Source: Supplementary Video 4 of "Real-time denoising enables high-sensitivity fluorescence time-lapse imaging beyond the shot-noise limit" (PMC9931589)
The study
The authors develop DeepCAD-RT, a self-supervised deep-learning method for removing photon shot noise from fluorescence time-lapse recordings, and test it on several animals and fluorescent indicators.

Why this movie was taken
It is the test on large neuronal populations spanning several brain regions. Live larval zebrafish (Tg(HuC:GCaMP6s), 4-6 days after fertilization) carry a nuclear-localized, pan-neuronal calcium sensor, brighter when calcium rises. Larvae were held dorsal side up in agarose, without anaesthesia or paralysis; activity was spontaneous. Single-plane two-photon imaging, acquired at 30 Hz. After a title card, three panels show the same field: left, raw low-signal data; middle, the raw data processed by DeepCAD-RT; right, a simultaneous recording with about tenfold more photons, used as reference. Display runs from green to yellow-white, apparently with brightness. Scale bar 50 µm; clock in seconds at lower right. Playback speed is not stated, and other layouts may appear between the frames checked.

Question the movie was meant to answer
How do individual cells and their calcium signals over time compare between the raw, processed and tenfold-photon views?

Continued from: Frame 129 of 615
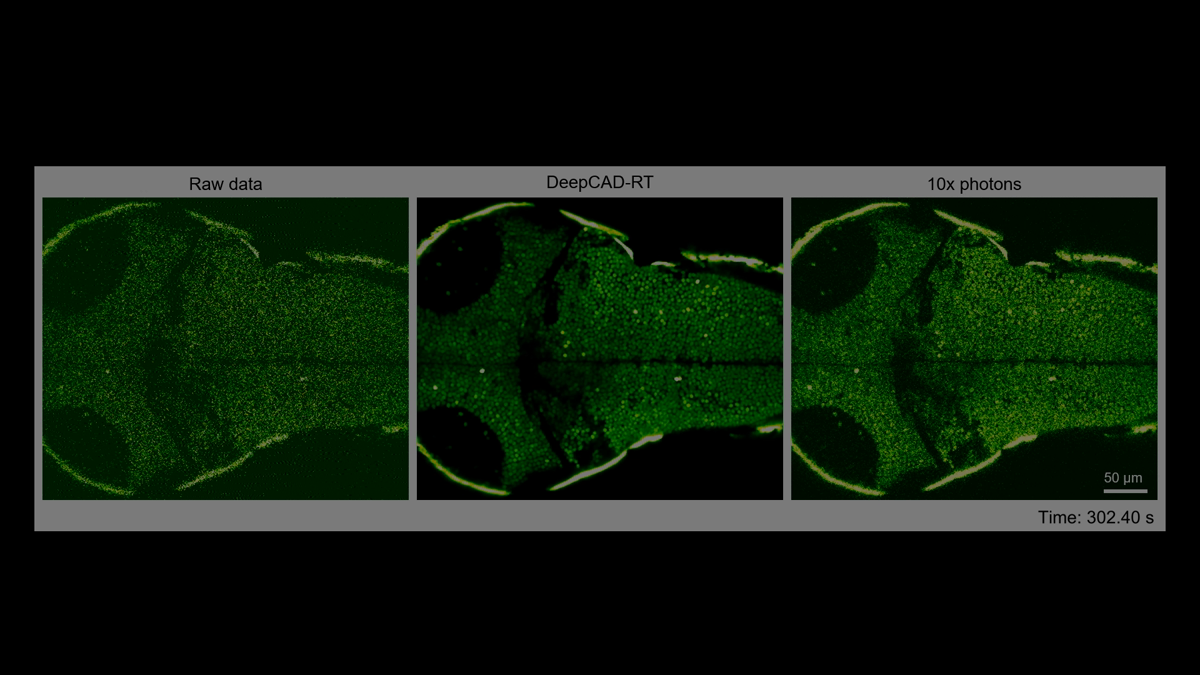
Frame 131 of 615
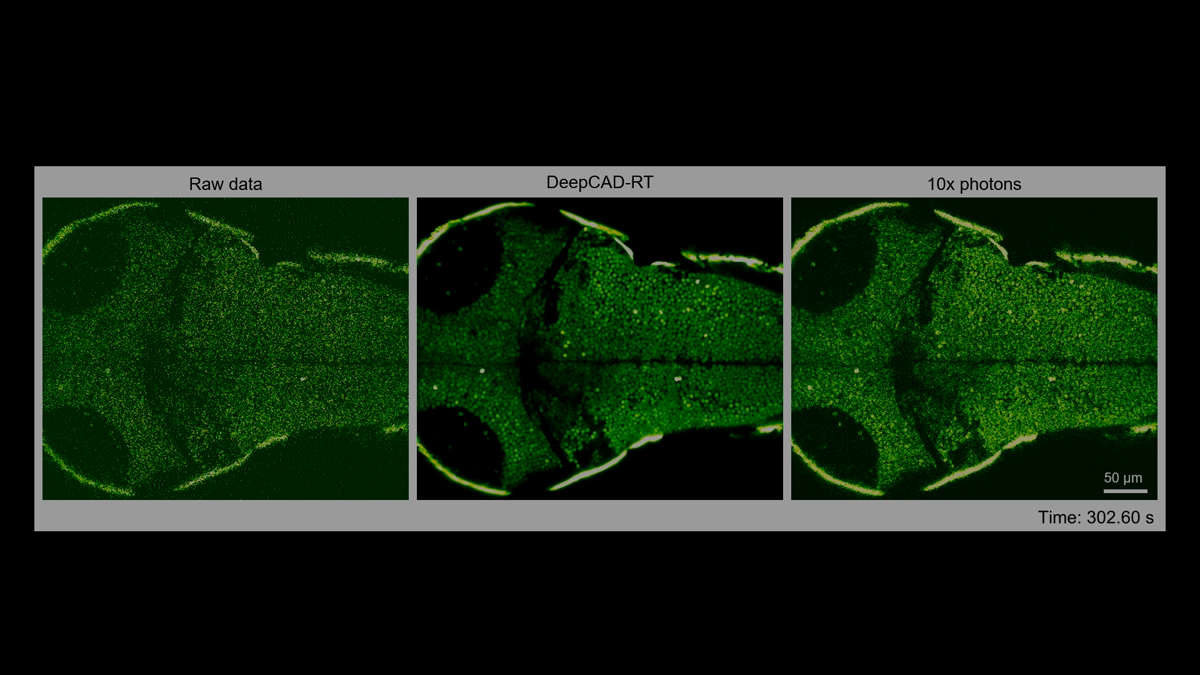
The lateral hindbrain pair is completing its joint rise. Only 0.20 s passes on the clock, and beyond the continuing fade-in the nucleus nearer the midline still gains, while its more lateral neighbour holds level. Since the brain appeared, the first has more than doubled and the second has gained about 40% in DeepCAD-RT, and both rise in the tenfold-photon view too. This is the first good candidate for firing.

Applying the persistence test, other hindbrain nuclei hold up as steady individual cells. In the reference, a short string of bright nuclei just behind the boundary beside the midline and the elongated nucleus across the midline keep their positions, while much of the fine grain around them rearranges. DeepCAD-RT shows bright nuclei at matching places, so it is unlikely to have invented them from noise.

Such steady, scattered bright cells could carry more sensor or hold higher calcium through sustained firing. In other work, some caudal hindbrain neurons fire persistently to hold eye position (PMC6936144), but only a slow rise or decay from each nucleus's own baseline could separate these explanations here.

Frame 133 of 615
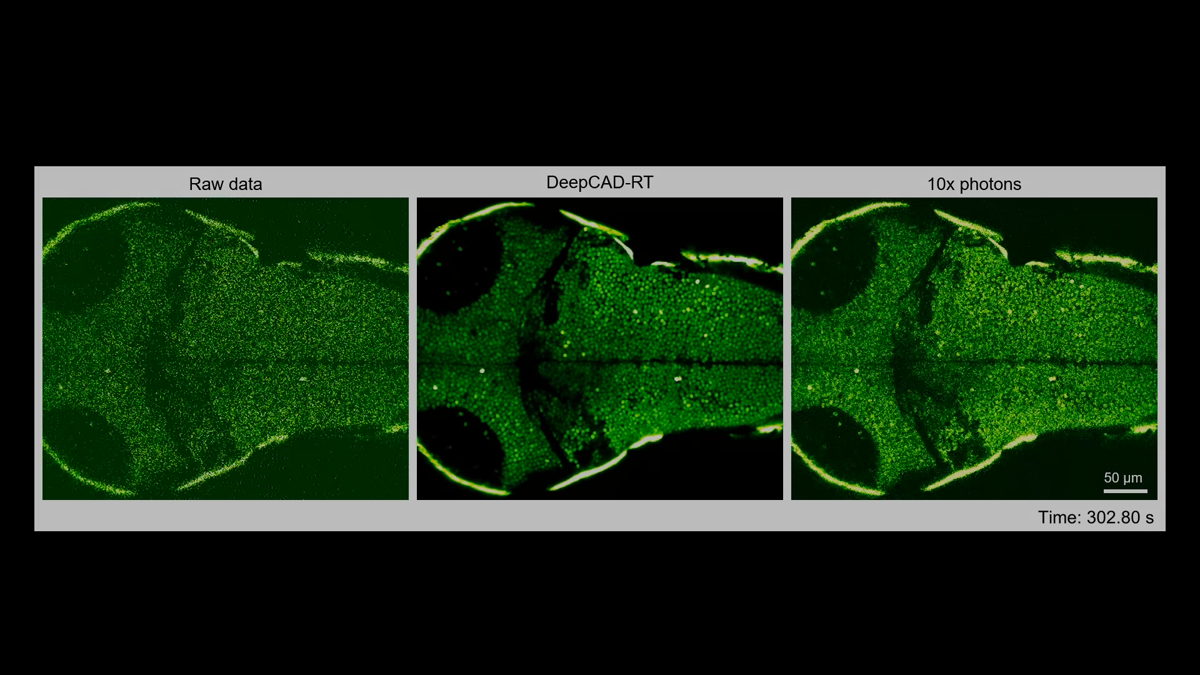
The lateral hindbrain pair now holds its new, higher signal and no other neuron clearly changes: the clock advances 0.20 s, and the remaining brightening is shared by nuclei, skin and panel borders. The conspicuous nuclei in the tectal cell layer and hindbrain stay in place in the processed and tenfold-photon views, so there is no visible sign of a swimming attempt moving the brain.

The elongated hindbrain nucleus keeps an uneven, two-lobed outline in the reference, which modestly favours two touching cells over one. If they are two neurons, one lobe should eventually brighten or fade without the other, though cells that fire together would remain indistinguishable.

In the raw view, the elongated nucleus and the bright tectal nucleus nearest the boundary stand out from shot noise, whereas the isolated cells in the tectal neuropil are hard to find. Those cells recur in the reference and after DeepCAD-RT, so they are probably real, dim neurons, but their steady presence does not show that they are firing.

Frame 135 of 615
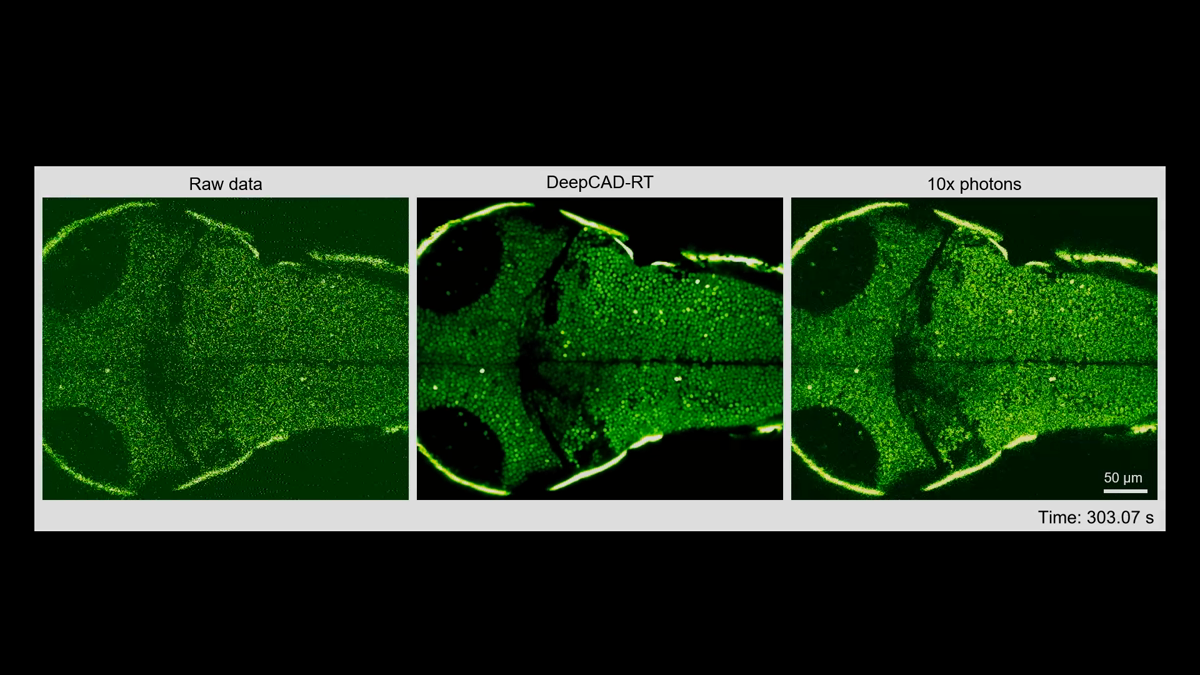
A third hindbrain neuron, just lateral to the bright pair, is probably joining it. The clock advances 0.27 s, and beyond the nearly finished fade-in this nucleus rises by about a quarter in DeepCAD-RT, where its climb was already under way, and more noisily in the tenfold-photon view. The pair itself stays level. Staggered onsets among close neighbours suggest recruitment within one local group, although each cell could also be following shared input at its own threshold.

Since the brain appeared, 1.34 s have passed with the conspicuous nuclei in place, too short to rule out slow decay from earlier firing in the cells that look steady. The elongated hindbrain nucleus keeps its two-lobed outline in the reference, and neither lobe has clearly changed alone, so the two-cell reading is neither strengthened nor weakened.

Behind the boundary, a lateral island of packed nuclei persists beside the nucleus-poor tissue in the reference and after DeepCAD-RT. It could be a cerebellar granule-cell cluster, since granule cells pack densely in other work. Its brightness could reflect packing and sensor expression as easily as activity.

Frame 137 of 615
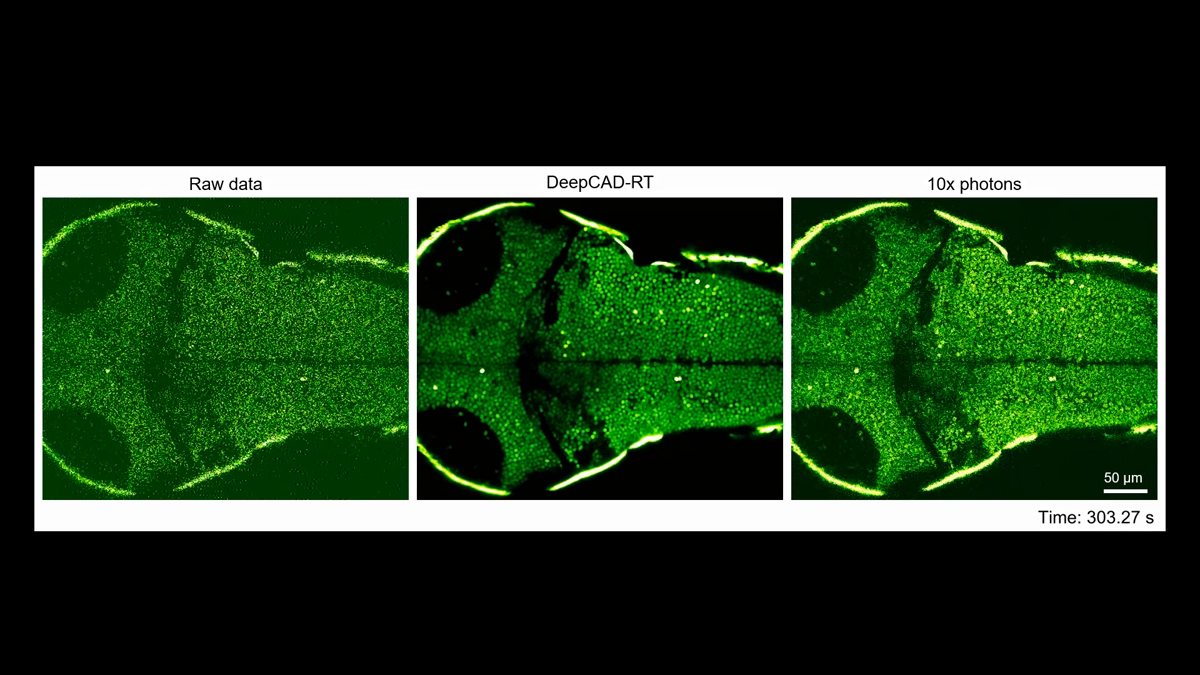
The neurons show no clear new calcium change over the 0.20 s that passes; the lateral pair and its third neighbour stay raised. The panel borders have now reached near-full white, so the fade-in is essentially complete and later changes can be read directly, although the baseline of those three nuclei lies below their present signal. The last small brightening is shared by nuclei and skin, and the conspicuous nuclei keep their places in the processed and tenfold-photon views, so the brain has not visibly moved.

The skin can now serve as a rough internal control. HuC drives expression in neurons, so the rim's signal is probably autofluorescence or scattered light rather than sensor reporting calcium. A nucleus that brightens while the skin and neighbouring nuclei hold steady would be a good candidate for firing, although saturation of the rim on this display could hide a shared rise.

In the reference, nuclei of the lateral hindbrain near the boundary look more distinct than before. Video encoding or residual noise is likelier than any cellular change, since the same cells were already separated after DeepCAD-RT.

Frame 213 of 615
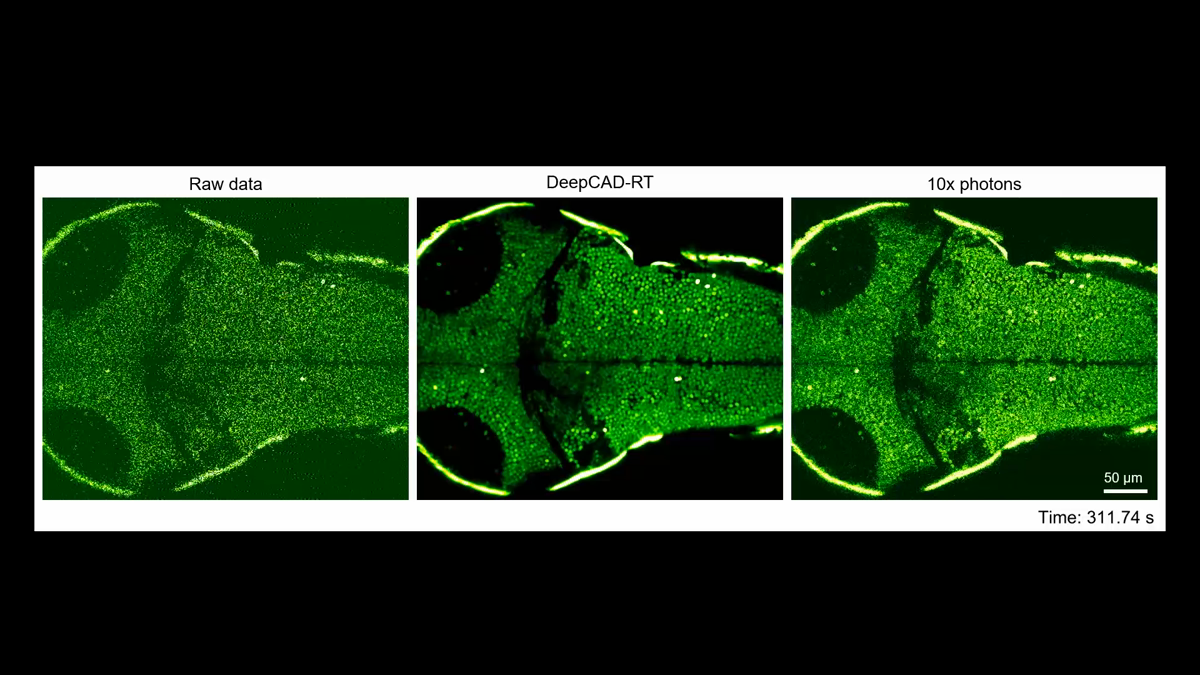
About a dozen tectal neurons on one side, the same side as the lateral hindbrain pair, have fired together. Thirteen nuclei behind and medial to the tectal neuropil brighten between about 308.6 and 309.5 s in the DeepCAD-RT and tenfold-photon views, then fade to near baseline by about 312 s. Two tectal cells near the midline, on the other side, join. Skin and silent neighbours hold position. In other work, such compact tectal assemblies arise spontaneously, without retinal input (PMC6021757). In the raw view most of these cells are hard to pick out.

The lateral hindbrain pair, already raised, stays bright; the member nearer the midline steps up again at about 305.3 s, and the third neighbour climbs until about 311 s. These staggered gains favour continued firing over decay from one burst.

One lobe of the elongated nucleus dims from about 305 to 307 s in all three views, then recovers by 308 s, while the other stays nearly level in the reference. The nucleus is therefore probably two neighbouring neurons.

Nuclei just behind the boundary beside the midline look dimmer by the end, probably as calcium clears.

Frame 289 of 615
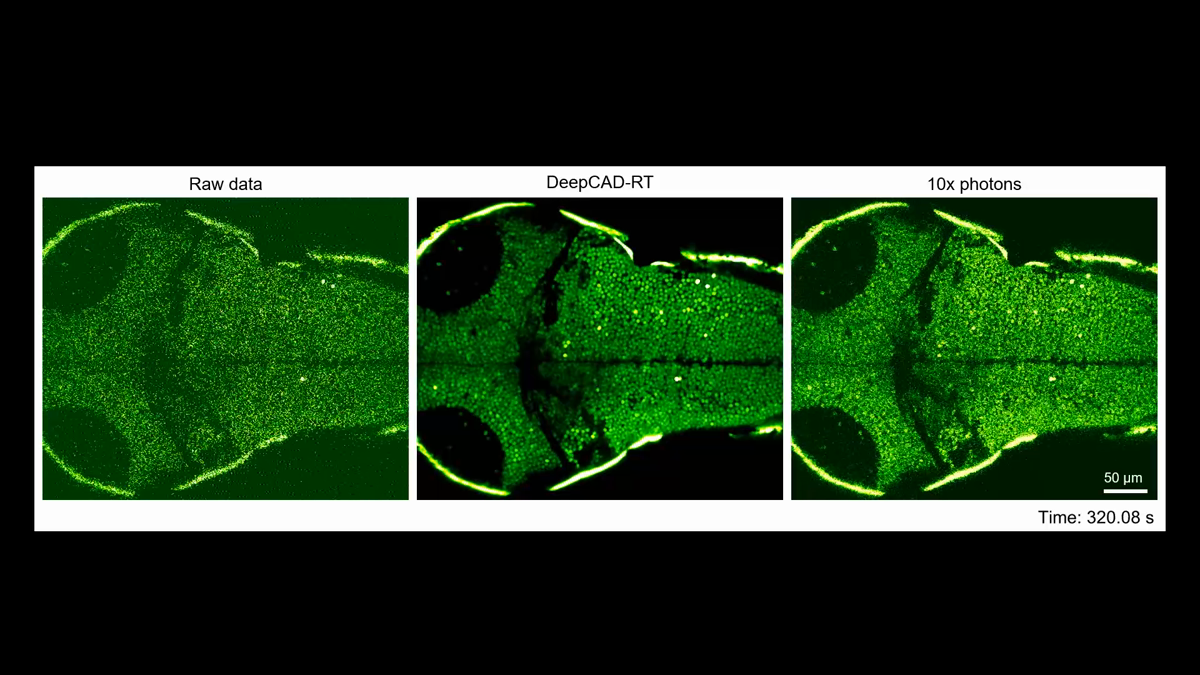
A tectal neuron near the midline is probably clearing calcium from its nucleus after earlier activity. The conspicuous nucleus nearest the boundary is still bright at about 313 s, then fades over several seconds and no longer stands out by about 319 s in the DeepCAD-RT or tenfold-photon views, and its spot is also lost from the raw view. Neighbouring nuclei and skin stay in place, which argues against movement. The fall means high sensor expression alone cannot explain its earlier brightness.

The lateral hindbrain pair stays bright, extending its plateau to about 17 s, with its third neighbour now bright beside it. Set against the tectal cell's fade, this favours continued firing over slow sensor decay, although chronically raised calcium is possible. A hindbrain nucleus near the opposite lateral edge, by contrast, peaks near 313 s and falls within about 5 s. Both lobes of the elongated nucleus hold steady.

Just behind the boundary beside the midline, a few nuclei appear brighter again by about 319 s, suggesting renewed firing there, but the change is modest. Activity in this interval is cell-specific rather than regional.

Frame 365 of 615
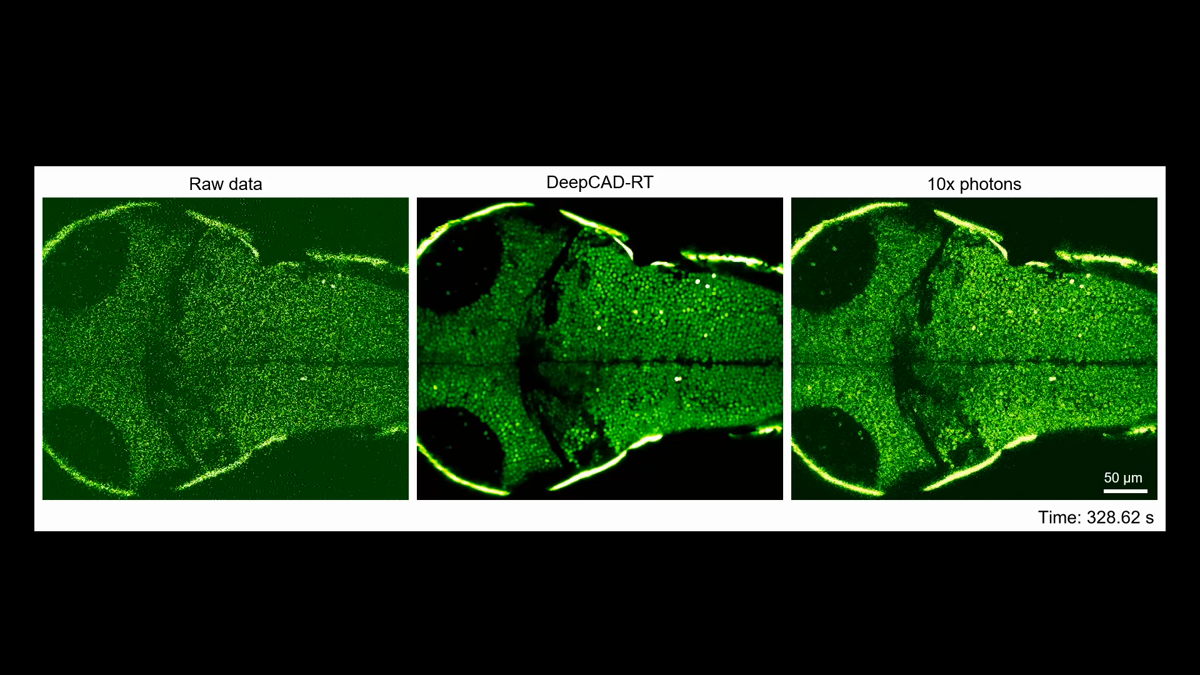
The hindbrain neurons mostly hold their calcium state for these 8.5 s. The lateral pair stays bright in all three views, stretching its plateau to roughly 26 s. A single burst followed by slow nuclear GCaMP6s decay should have faded visibly by now, so repeated firing or chronically raised calcium is more likely. The third bright nucleus beside the pair is clear after DeepCAD-RT and in the tenfold-photon reference but hard to find in the raw data, so a real cell there would easily be missed without denoising.

The clearest new transient comes from a tectal neuron on the midline, close to the boundary. Its nucleus rises near 322-323 s in both cleaner views and fades over about 5 s, a time course close to that of the fading tectal neuron before it and quite unlike the pair's.

The nuclei just behind the boundary beside the midline look dimmer again by 328.62 s, which would fit calcium clearing after the modest rise near 319 s. Both lobes of the elongated nucleus stay bright.

Neurons and skin keep their positions, and no wave or brain-wide burst appears.

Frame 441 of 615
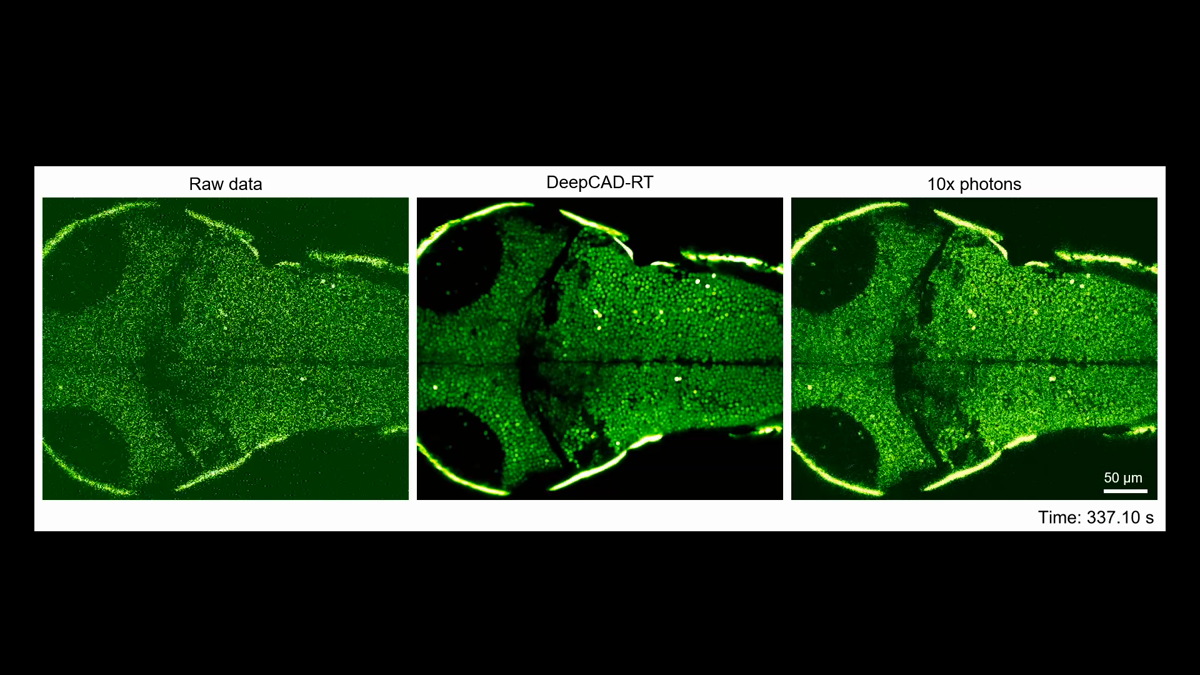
Two bursts stand out, one bilateral and one local. Near 330.9 s about seven hindbrain nuclei on each side, many in roughly mirrored lateral groups toward the rear, brighten within about a second in the DeepCAD-RT and tenfold-photon views, then fade over about 5 s. Shared descending drive or commissural coupling could recruit both sides. The skin does not shift, so a visible body movement did not accompany it.

A pair of adjacent neurons in the anterior hindbrain, on one side of the midline, then fires. One nucleus is halfway up by about 335.8 s and its neighbour follows within roughly half a second; both are bright in all three views by 337.10 s. The short lag suggests shared input or local coupling, and no matching group brightens across the midline.

A tectal neuron near the midline, farther forward from the boundary, recovers its earlier brightness by about 334 s. Its earlier onset argues against one synchronous trigger for both regions.

The lateral hindbrain pair remains bright, for about 34 s now, further favouring sustained firing or chronically raised calcium. The elongated nucleus is unchanged.

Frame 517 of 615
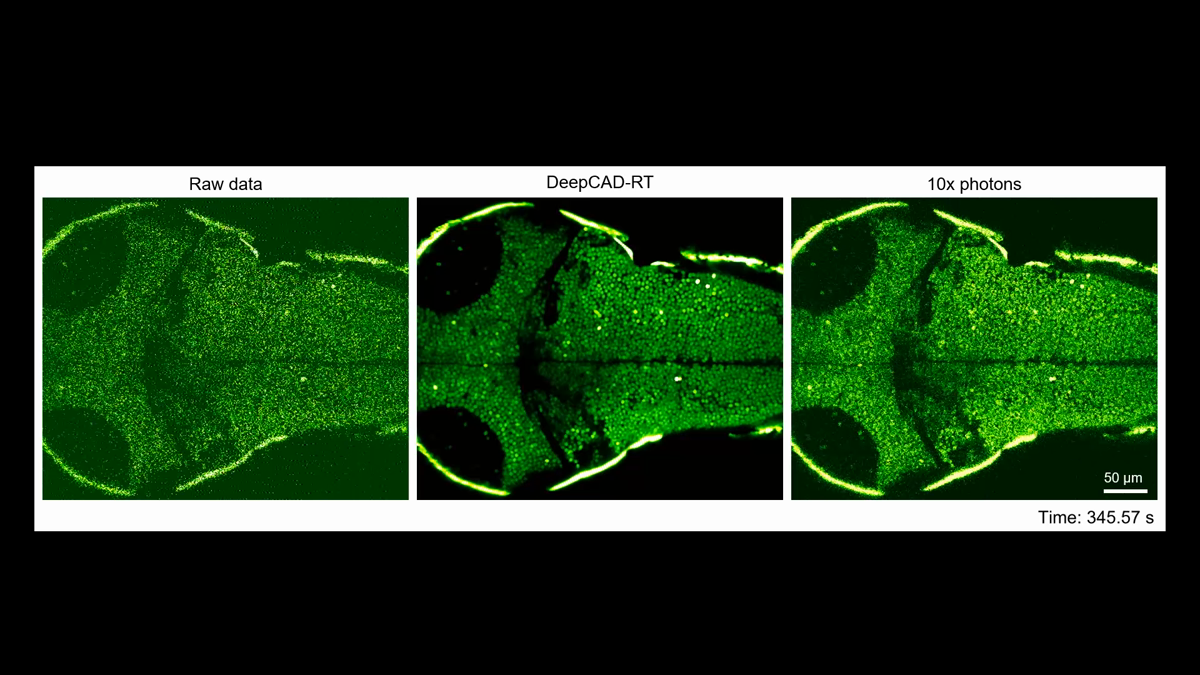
The two anterior hindbrain neurons that fired near 337 s have probably stopped and are clearing calcium from their nuclei. They decline gradually from about 338-340 s, have lost roughly half of their displayed rise by about 344 s, and are much weaker by 345.57 s in the DeepCAD-RT and tenfold-photon views; the raw trace falls too. A rise within about 1.3 s followed by a fall over several seconds is the asymmetry expected of a burst: calcium enters quickly, but nuclear clearance and GCaMP6s unbinding are slow. The nuclei fade at roughly the same time, which supports a shared episode of activity.

A neuron at the hindbrain midline steps up to a modest, sustained level from about 342.9 s, and a few tectal neurons, mostly near the midline, brighten near 345 s. Both changes appear in the two cleaner views.

The lateral pair is still bright after about 43 s, although one member fluctuates more in the raw view. The same sensor can evidently fall within seconds, so the pair's plateau more likely reflects repeated firing or chronically raised calcium than slow sensor decay. The elongated nucleus is unchanged, skin and brain hold position, and activity remains local.

